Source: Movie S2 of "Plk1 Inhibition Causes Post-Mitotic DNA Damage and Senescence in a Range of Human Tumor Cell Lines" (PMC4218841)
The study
Plk1 is a kinase with roles throughout mitosis and in DNA repair. The authors block it in several human cancer cell lines, using small-molecule inhibitors or siRNA, and examine cell division, DNA state and the later fate of the cells, in culture and in mouse xenograft tumours.

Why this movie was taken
It follows living cells under a Plk1 inhibitor, alongside assays on cells harvested at fixed times. HCT116 cells (human colon cancer, p53 wild type) are treated with the Plk1 inhibitor BI 2536 at 10 nM; Movie S1 is the control. Single panel, real-time phase-contrast microscopy in greyscale, with no fluorescent marker. The printed clock runs from 00:00 to 005:00:00, read as days:hours:minutes, so 5 days in 481 frames, or about 15 min per frame if evenly spaced. When the drug was added relative to the first frame is not stated. No scale bar is given.

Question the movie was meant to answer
What do individual HCT116 cells do over 5 days with Plk1 inhibited: do they enter and leave mitosis, how long does this take, and what becomes of them in shape, size, number and survival?

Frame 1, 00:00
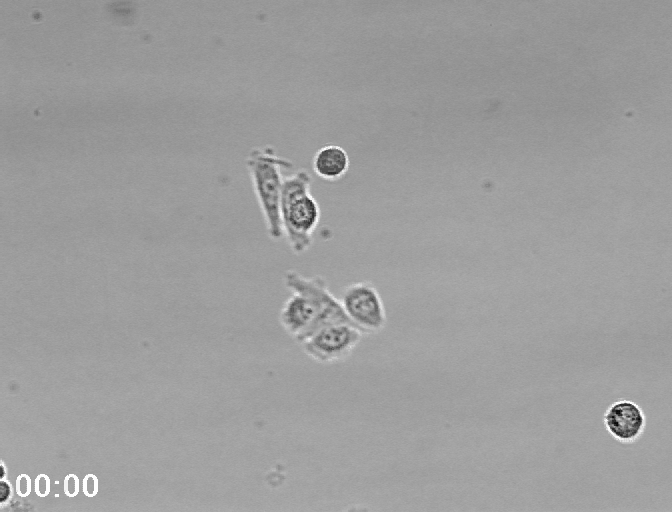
These HCT116 colon cancer cells grow attached in small epithelial islands, and nearly all of them here are in interphase: flattened, with nuclei in which dark nucleoli are still visible, so the nucleus has not yet been dismantled for mitosis. Two spread cells lie side by side, and a group of about three or four adheres closely below them, leaving plenty of free surface for growth. In other work, untreated HCT116 cells cycle in under a day, round up for mitosis, divide within about an hour and flatten again as two daughters. Plk1 helps drive mitotic entry, matures the centrosomes, stabilises kinetochore attachment to microtubules and promotes cytokinesis. Inhibited cells often fail to align their chromosomes, so the spindle checkpoint holds them rounded in mitosis. They may then die, divide abnormally or slip out undivided and tetraploid, where wild-type p53 could stop further cycling. Partial inhibition, possible at 10 nM, might allow several of these outcomes.

Two isolated cells are already round and refractile, one beside the upper pair and one far from both groups. They could be mitotic, poorly attached or dying; no chromosome plate is discernible, and only their later behaviour can decide. Drug exposure before this frame is unknown.

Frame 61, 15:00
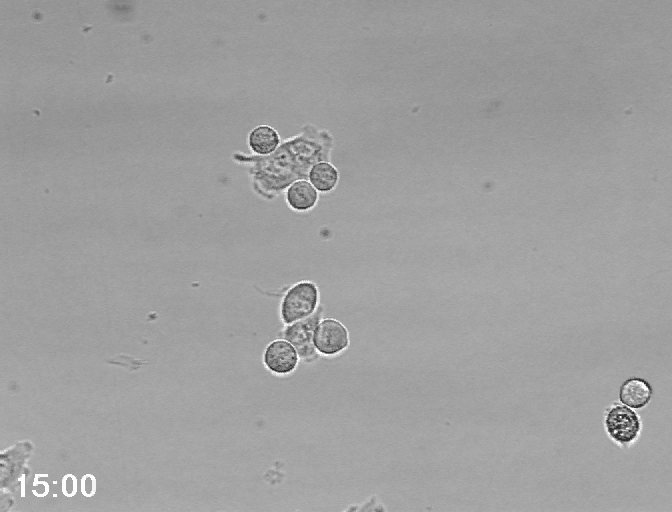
HCT116 cells are entering mitosis, but some cannot leave it as two. The central lower cell rounds at 02:15 and shows a dark bar, probably a metaphase plate, from 02:30 to 03:15. It stays round until 06:30, over 4 h against roughly 30-60 min in the untreated control, then pinches into two unequal bodies at 06:45 that rejoin by 07:15 and flatten as one cell. A furrow that starts and then regresses fits partial Plk1 inhibition; in HeLa cells 250 nM BI 2536 given at anaphase blocked furrowing altogether by keeping Rho from the division site (PMC1853238).

Outcomes vary. Two upper cells round at 03:30-03:45. One cleaves into two similar bodies at 05:15, which flatten into the island by 06:45; whether they stay separate is unclear. The other is still round at 15:00, over 11 h later, probably held by the spindle checkpoint. A lower cell is round from 09:00 and others round up around 14:00, so rounded cells accumulate.

The isolated round cell beside the upper pair looks double at 00:15-00:45, is one body by 01:15 and has spread by 02:15, perhaps another failed cleavage. The distant one stays dark and granular, its state uncertain.

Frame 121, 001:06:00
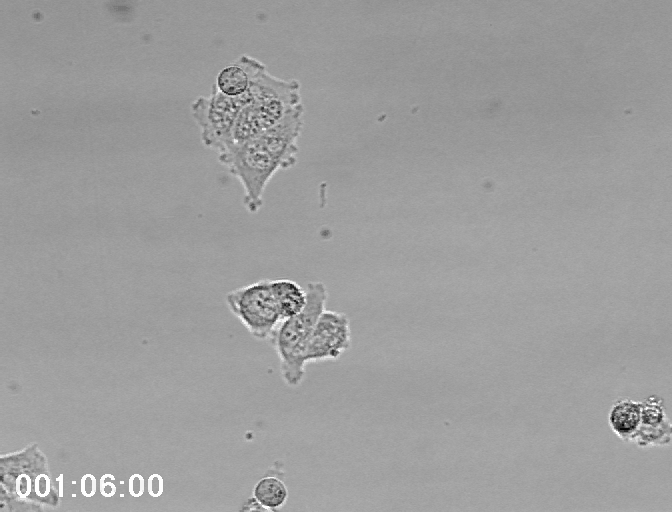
Many rounded HCT116 cells respread by day 1, 06:00, but several first try to cleave and fail. In the lower island one cell rounds at 15:15, pinches in two at 16:45 and is a single round body again by 17:15, then flattens around a clumped nucleus. Its neighbour, round from 14:00, blebs into a dumbbell from about 18:15 and settles by 22:45, leaving a small dark fragment. A large upper cell, round by 16:15, breaks into lobes around 21:00-21:30 before the island flattens. These attempts point to mitotic exit with defective cytokinesis, leaving probably tetraploid cells, more than to simple slippage; DNA content is not visible.

Longer arrests end variously. The upper cell round since 03:45 starts to respread at about 18:00, some 14 h later, as slippage would allow. The lower cell round since 09:00 collapses into a dark granular mass by day 1, 04:45, after nearly 20 h, favouring death from mitosis. One upper cell respreads between 04:15 and 05:30; another is still round at 06:00. The islands hold about five and four cells, with overlap making the upper count uncertain.

The distant smooth round cell splits into two similar bodies by 03:15, and a ruffled, spread cell lies there by 04:45, so part of it survives. Its dark companion stays intact.

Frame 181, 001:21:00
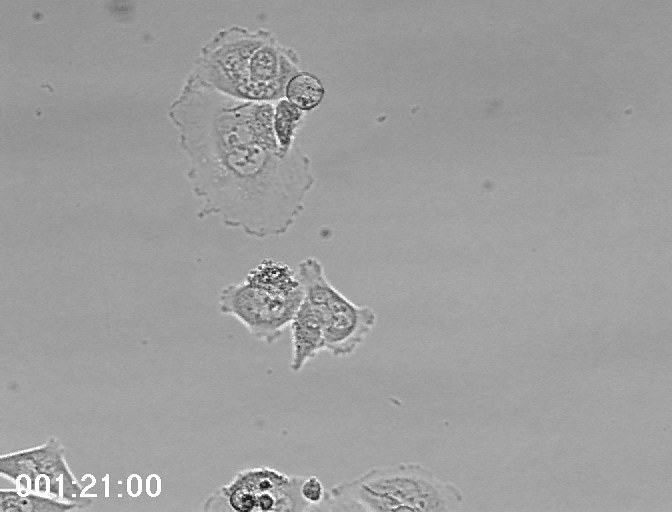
The surviving HCT116 cells are now enlarging rather than multiplying. The lowest cell of the upper island stays tapered until about day 1, 16:00, then extends a broad, ruffled lamella over the next 5 h, around a large, irregular nucleus with prominent nucleoli. This probably reflects growth and stronger matrix adhesion after failed division, perhaps with p53 and p21 blocking the cycle, as they do in A549 cells that fail cytokinesis (PMC5287111). It may be early senescence, but shape alone cannot show that, or ploidy.

Mitotic rounding continues alongside. The island's round cell settles by 11:00; a cell rounds between 12:45 and 13:00 and is still round at 21:00, 8 h later. If it is one of the respread cells it has entered mitosis again, but its lineage is unclear. A spread cell beside it shrinks abruptly between 20:15 and 20:45 into a dark, narrow body, possibly the onset of death from interphase.

In the lower island, the dark granular cell does not respread but blebs into a persistent cluster of fragments, supporting apoptosis after its long arrest. Its three neighbours stay flat, one turning granular and tapered from about 17:45, and neither island shows a clear division. The distant ruffled cell rounds and spreads again before leaving view, so it was alive.

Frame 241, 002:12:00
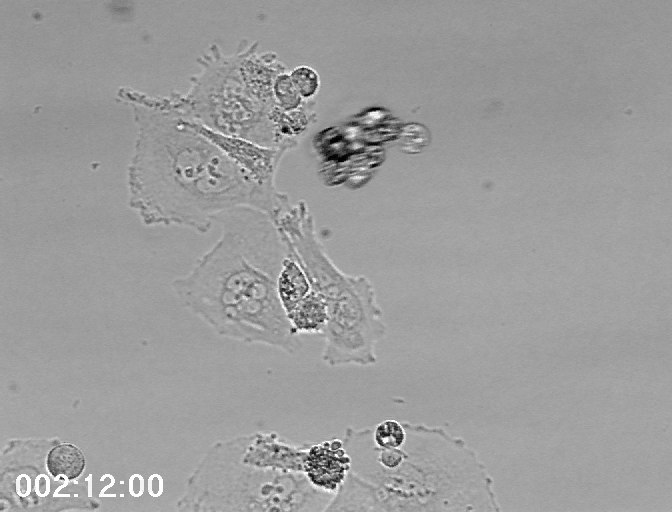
The HCT116 population is splitting into cells that die and survivors that keep enlarging. The upper island's round cell cleaves at day 1, 21:30, after about 8.5 h rounded, passing through an hourglass into two similar bodies. They stay pressed together and compact; one turns pointed and attached between day 2, 05:15 and 07:45, so it is alive, but neither spreads like a normal daughter, and completion of cytokinesis is uncertain.

Other cells die from interphase. The dark contracted cell beside the pair blebs by 21:45. In the lower island the tapered granular cell, probably the one that respread after its dumbbell-shaped cleavage on day 0, contracts between about 21:15 and 22:45 and stays blebbed, roughly a day after leaving mitosis. A large granular cell near the lower edge collapses into a blebbing mass between 10:45 and 11:30.

The two other lower cells spread widely and link with the upper island. The one whose furrow regressed on day 0 now has a nucleus of several rounded lobes, as expected if envelopes re-form around scattered chromosomes in an undivided cell, though ploidy is unseen. A slender granular cell stays motile over the upper giant. Near the lower edge a cell is round from 04:30 to 12:00, so arrest may still be occurring. The out-of-focus cluster drifting in is probably detached, perhaps dead, cells.

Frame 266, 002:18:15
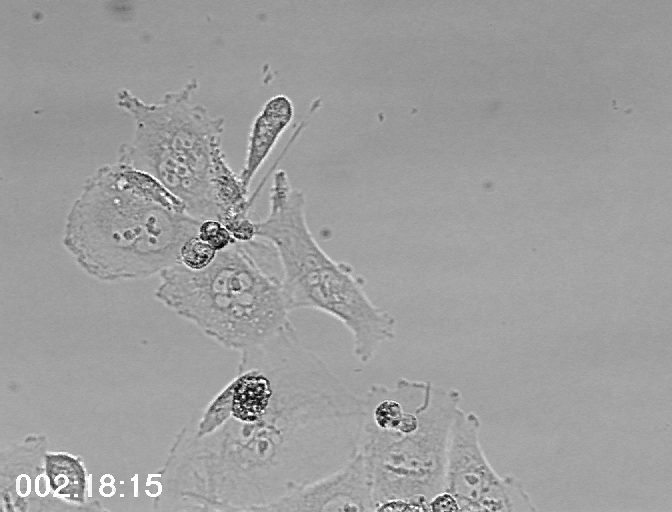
The surviving HCT116 cells are migrating and remodelling their contacts, and one more cell is leaving its rounded state. The cell near the lower edge, round since 04:30, bulges briefly between 12:30 and 13:15, is round again at 14:00, then becomes angular and flatter by 18:15. It remains one body, so exit without division after roughly 8-10 h is favoured, with DNA content unseen.

The paired bodies on the upper island, products of the late day 1 cleavage, draw together from about 13:00 and by 16:30 form one club-shaped cell with a tail anchored to the island. Incomplete cytokinesis, with the halves rejoining, is the likeliest reading, though overlapping cells are possible.

The granular bodies of both islands converge where the large cells meet, probably carried passively by these moving neighbours. They stay compact, with no clear engulfment. The lobed nucleus keeps its form, consistent with stable multinucleation, and the giant cell below spreads up towards the group. No survivor clearly divides.

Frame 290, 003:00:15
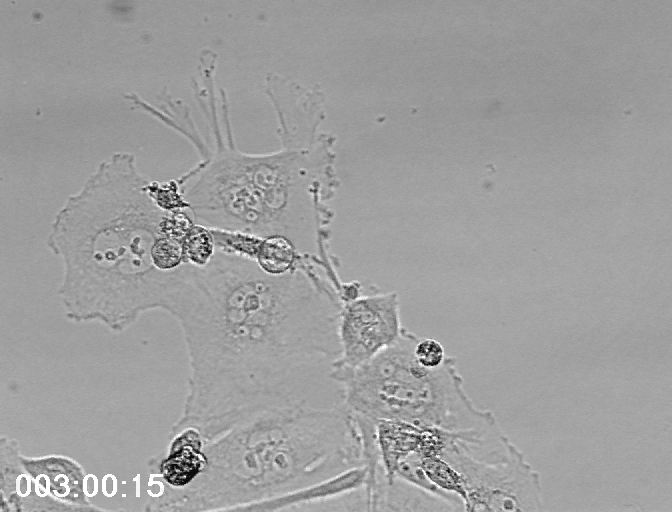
The large HCT116 survivors are still motile and remodelling their adhesions, while smaller neighbours contract and probably die. The elongated cell beside the upper island extends a ruffled front toward the lower group until about 22:15. Its tail then pulls in within an hour or so and it settles as a compact polygon against that group, so front-rear polarity and actomyosin contraction still work. The uppermost large cell spreads outward until about 23:15, then withdraws its margin, leaving retraction fibres still anchored to the substrate.

The slender granular cell between the two upper large cells shortens, blebs by 22:15 and shrinks to a dark body by 23:15, favouring apoptosis from interphase. The club-shaped cell rounds by about 21:15 and stays round; mitotic re-entry, loss of adhesion and early death all remain possible.

The cell near the lower edge flattens further without dividing, which supports slippage. The multilobed nucleus persists in a widening cell, and no division is seen.

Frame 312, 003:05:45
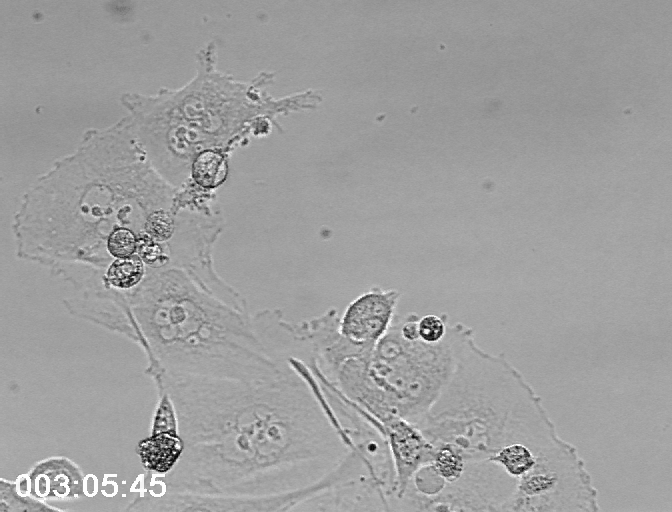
The large survivors are pulling against one another and re-spreading, while no cell clearly divides. The middle giant cell with the multilobed nucleus withdraws its free margin between about 02:00 and 04:00 into a taut concave edge anchored at the lower group, as actomyosin tension between fixed adhesions would produce. By 04:45 it sends a thin lamella back into the gap, probably by renewed actin polymerisation. Its nuclear lobes persist throughout, so this is an interphase change of shape. The uppermost cell contracts on retraction fibres, then shifts against its large neighbour.

The rounded club-shaped cell stays round as its granular tail comes free by 03:00 and then shrivels into fragments, which favours death, though mitotic arrest remains possible. The compact polygon becomes a refractile oval by 01:15 and stays so; rounding without a visible chromosome plate could mean mitotic entry or loosening adhesion. In the lower group, granular neighbours contract into separate bodies, one beside a smooth, clear bleb, consistent with continuing death.

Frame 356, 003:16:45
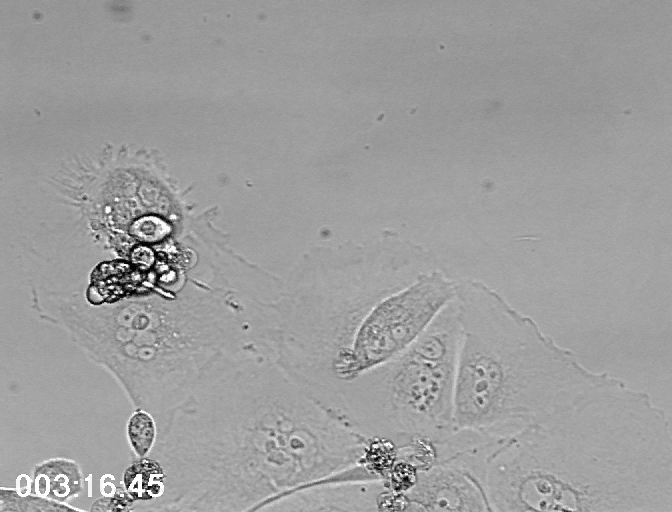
One of the giant HCT116 survivors dies directly from interphase. The cell under the older granular bodies in the upper island is still flat with dark nucleoli at 13:45; by 14:00 its spread body has collapsed into a fringed, blebbing strip, which rounds into a dense mass by 15:00-16:45. A collapse within about 15 min, without rounding beforehand, favours apoptosis, perhaps driven by damage built up after failed mitosis. The uppermost cell is distinct: it contracts too, leaving radial retraction fibres, but keeps a visible nucleus, so it probably responds to its neighbour's lost anchorage.

The refractile oval on the lower group becomes angular by 06:45, flattens as one cell by about 08:45 and later elongates, so loosened adhesion, or another exit without division, is likelier than division. One granular neighbour I called dying extends thin processes from about 09:30 to 13:00, so it was probably still alive before it apparently joined the compact cluster. The rounded club-shaped cell narrows into a refractile lens by 13:15 and shows a round central body, perhaps its nucleus, by 16:15, its fate open.

The multilobed nucleus persists while its cell contracts and re-spreads. No survivor clearly divides.

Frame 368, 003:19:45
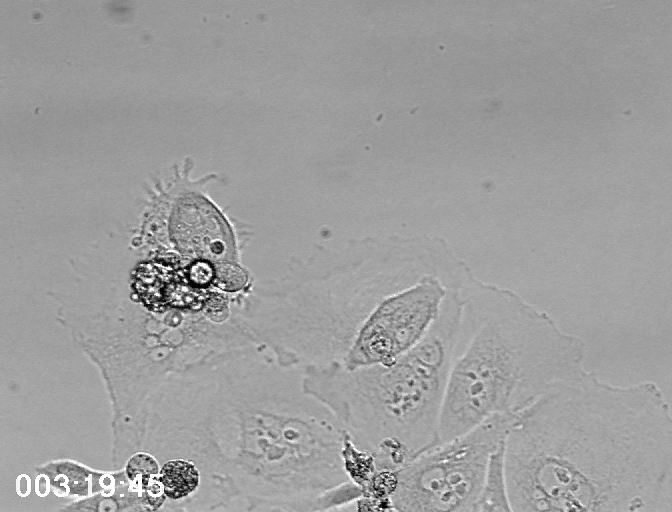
The giant survivor with the multilobed nucleus is still cycling between contraction and spreading. It draws in tightly around its nucleus by 17:45, then extends a broad lamella again by 18:45, so actomyosin pulling and renewed actin protrusion both still work. Its separate lobes persist wherever the dead mass moving over it leaves them visible, so this remains an interphase shape change. A neighbour in the lower group also shows several rounded nuclear lobes, suggesting that mitotic exit without division left more than one multinucleated cell, though DNA content is unseen.

The uppermost cell narrows on its retraction fibres, and a dark round body comes to lie against or within it from 17:45, perhaps a vacuole or engulfed debris. The lens-shaped cell loses its refractility and becomes a pale oval; leaky membranes after death are possible, as is flattening. The teardrop cell rounds up as its tether to the giant goes, favouring lost anchorage over mitotic entry. A small granular body shifts onto the elongated cell, without clear engulfment. No cell divides.

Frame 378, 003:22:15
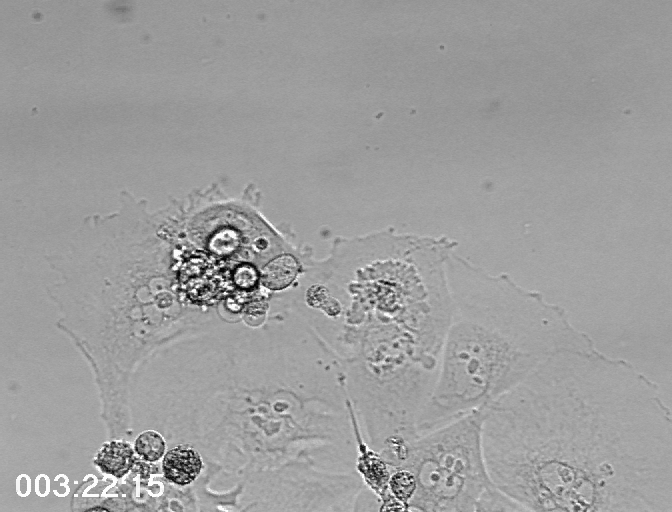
Interphase death now claims one, probably two, more HCT116 cells. The elongated cell lying over the lower group is intact until 20:30. By 21:00 it has collapsed into a ruffled, blebbing body, then packs into a dense sphere with a scalloped margin at 21:30-21:45 and opens into a rosette of blebs by 22:15. Rounding this brief and ending in fragmentation favours apoptosis, with caspase-driven actomyosin contraction, over mitosis. The small granular body resting on it appears to come off intact, so it was probably not engulfed.

The tapered cell beside the round bodies is still spread at 21:30, but a granular, blebbed body occupies its place by 21:45, probably another rapid collapse, although drifting dead cells could confuse this.

The multilobed giant stays motile: it pushes out a lamella by 21:30 while its opposite end thins to a tether, and its lobes persist. A refractile sphere appears over the uppermost cell by 22:15, either a vacuole or a bleb shed by the dead mass. No cell divides.

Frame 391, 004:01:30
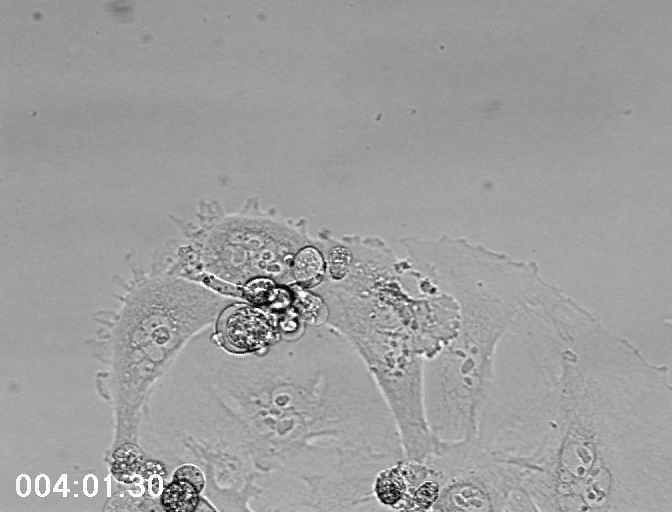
The giant survivors are contracting between fixed anchorages while corpses around them break down. The multilobed giant withdraws its outer margin by about day 4, 00:00, leaving retraction fibres, then narrows into a taut arc with its lobes intact. The cell on the other side of the central giant narrows into a similar anchored stalk by 01:30, as actomyosin tension would produce.

The dead mass changes from granular blebs to a smooth, swollen bubble around a granular core by 00:00-01:00, probably secondary necrosis: its membrane swells and fails with no phagocytes to clear it. The refractile sphere slides off the uppermost cell into this debris, so it was a body lying on top, not a vacuole; that cell flattens and shows clear nucleoli.

The rosette I called apoptotic does not fragment. It flattens and widens behind a scalloped margin by 01:00, so re-spreading after brief rounding is possible, which weakens that call; a collapsed corpse could look similar. No cell clearly divides.

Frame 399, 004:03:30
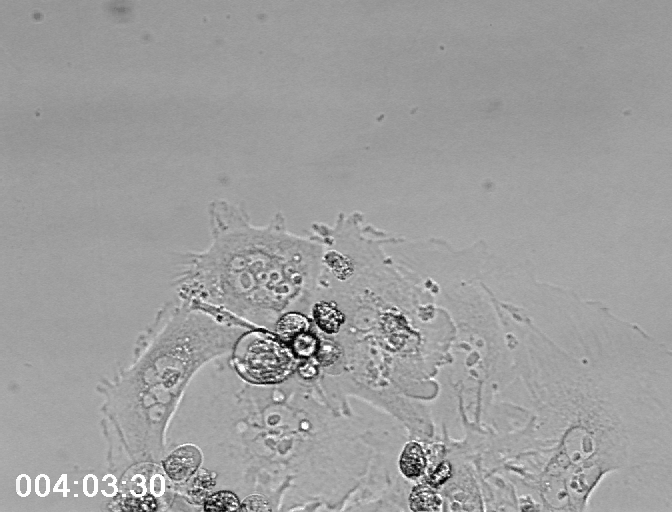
Another rounded HCT116 cell, or large cell fragment, enters execution-phase apoptosis while the giant survivors re-spread. The smooth oval body beside the uppermost cell keeps its outline until 02:45, but by 03:15 it has shrunk into a dark, knobbly, blebbing mass. Such blebbing needs ATP and contractile cortex, so this body was probably still alive; if it is the pale oval I suspected of having leaky membranes, that reading was wrong. The older swollen corpse stays bubble-like, as expected of secondary necrosis.

The multilobed giant relaxes its taut arc and broadens its lower end by 03:15, its lobes intact. Across the central giant, the anchored stalk shortens and widens. The scalloped cell there extends blunt, rounded lobes as its granules gather centrally, favouring re-spreading over a collapsed corpse, although its neighbour's lamella could contribute. Small bright droplets appear around the central giant's nucleus, possibly vacuoles. No cell divides.

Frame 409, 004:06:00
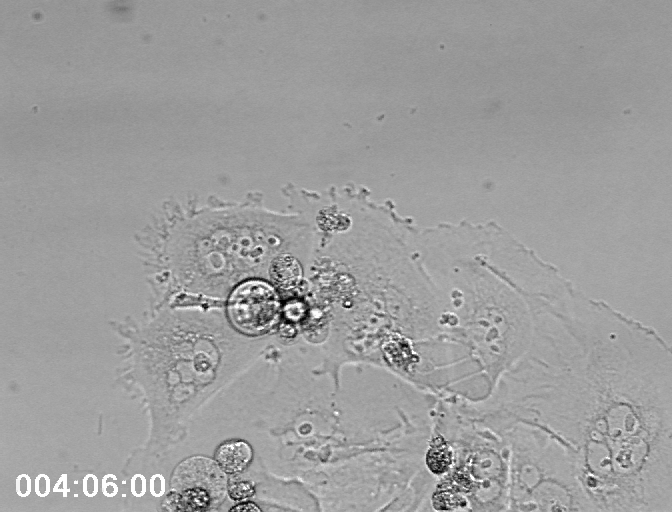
Several giant HCT116 survivors are spreading outward while corpses carried among them fall apart. The multilobed giant slackens its taut inner margin and widens by 05:15, with lobes and nucleoli intact. The large cell at the opposite end of the group also spreads around a nucleus of at least four lobes. Multinucleation is therefore not confined to one cell; failed cytokinesis or slippage could each produce it, and DNA content remains unseen.

The knobbly apoptotic body stays compact until about 04:00, loosens into a spiky sheet by 05:15, then fades to a pale granular patch by 06:00. Loss of membrane integrity and leakage of dense cytoplasm probably explain this, although brief re-spreading is possible. The older corpse rounds into a clear-rimmed sphere as its granular core disperses, fitting continued osmotic swelling.

The scalloped cell extends its blunt lobes into a thin, ribbed sheet, favouring living protrusion, but no nucleus is discernible under its dark clump. The central giant's droplets fade by 05:30, so they were probably transient vacuoles. No cell divides.

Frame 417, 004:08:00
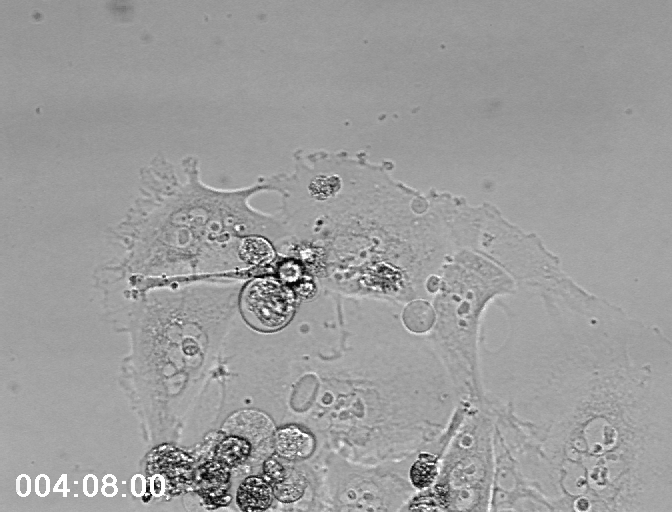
The scalloped cell now looks more like dying remains shedding membrane than a re-spreading survivor, which weakens my call of living protrusion. Its thin ribbed sheet withdraws between 06:15 and 06:45. A smooth, clear sphere sits beside its dark clump by 07:00, while a second clear lobe bulges from near the other side, hangs on a thin stalk at 07:15 and lies free by 07:45. Such organelle-free balloons fit membrane parting from a failing cortex; vacuoles in an underlying giant remain possible.

The pale granular patch of the earlier apoptotic body is largely gone by 06:45, which fits disintegration or detachment rather than re-spreading. The corpses gathering at the lower edge mostly move into view, so they do not show new deaths.

The giants keep contracting and re-spreading. The multilobed one tapers by 07:00, then widens again with its lobes intact, while a neighbour beyond the dark clump tightens into a waisted, anchored shape by 08:00. No cell divides.

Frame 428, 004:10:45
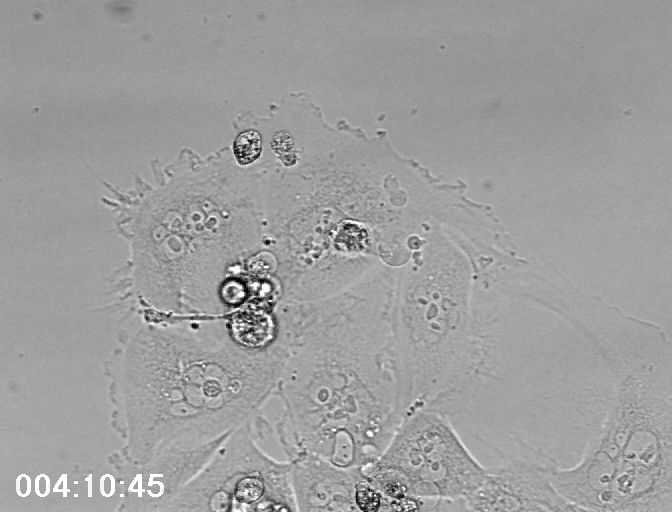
The giant survivors keep testing and resealing their shared boundaries, so their adhesion and actin machinery still works after more than four days. The upper-edge cell closes the gap beside its neighbour by 08:30, and the waisted cell re-spreads by about 09:00. A gap opens between the multilobed giant and the central giant around 09:30-09:45, probably where tension parts weak contacts, then narrows as lamellae advance. The multilobed giant flattens enough to show at least five nuclear lobes, as expected of a cell whose furrow regressed on day 0 and whose chromosomes were re-enclosed in several envelopes.

The dark clump now sits beside clear nucleoli in a broadly spread cell, so it may be debris on a living giant, weakening my call of dying remains. The swollen corpse loses its clear rim between 09:00 and 09:30, leaving a granular sphere, as if its membrane bubble ruptured or deflated. The corpse cluster at the lower edge leaves by 09:00, probably carried off. Droplets reappear around the central nucleus, perhaps vacuoles. No cell divides.

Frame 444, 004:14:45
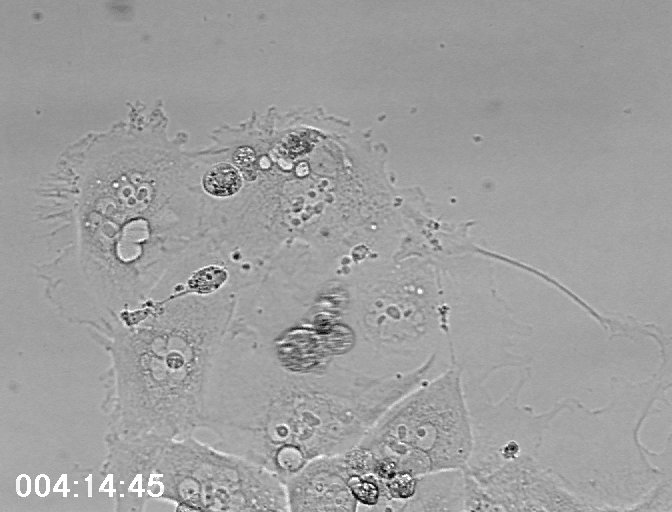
The giant survivors still pull, re-spread and seal gaps, and one opens a conspicuous clear compartment. The giant above the multilobed one shows a broad, smooth rounded area beside its nucleus from 12:15; at 13:45 it gains a bright, sharp outline, then shrinks behind an uneven, lobed rim to two joined lobes by 14:45. This looks more like a hole through the thin cell, opened by tension and closed by advancing lamellipodia, than a fluid vacuole, though height is not visible. Smaller clear bodies appear in or on the giant bearing the dark clump. That clump moves to its upper margin while the nucleoli stay put, strengthening the reading of debris on a living cell.

A gap beside the central giant at 11:30 is closed by 12:00. Its neighbour contracts, then re-spreads by 13:30. On the open side, the outlying multinucleated giant moves out of view, while a long, taut tether remains stretched from the group, probably a retracting extension. The swollen corpses sway and shift together, and by 14:45 the cluster is moving off its site, so it is only loosely attached. No cell divides.

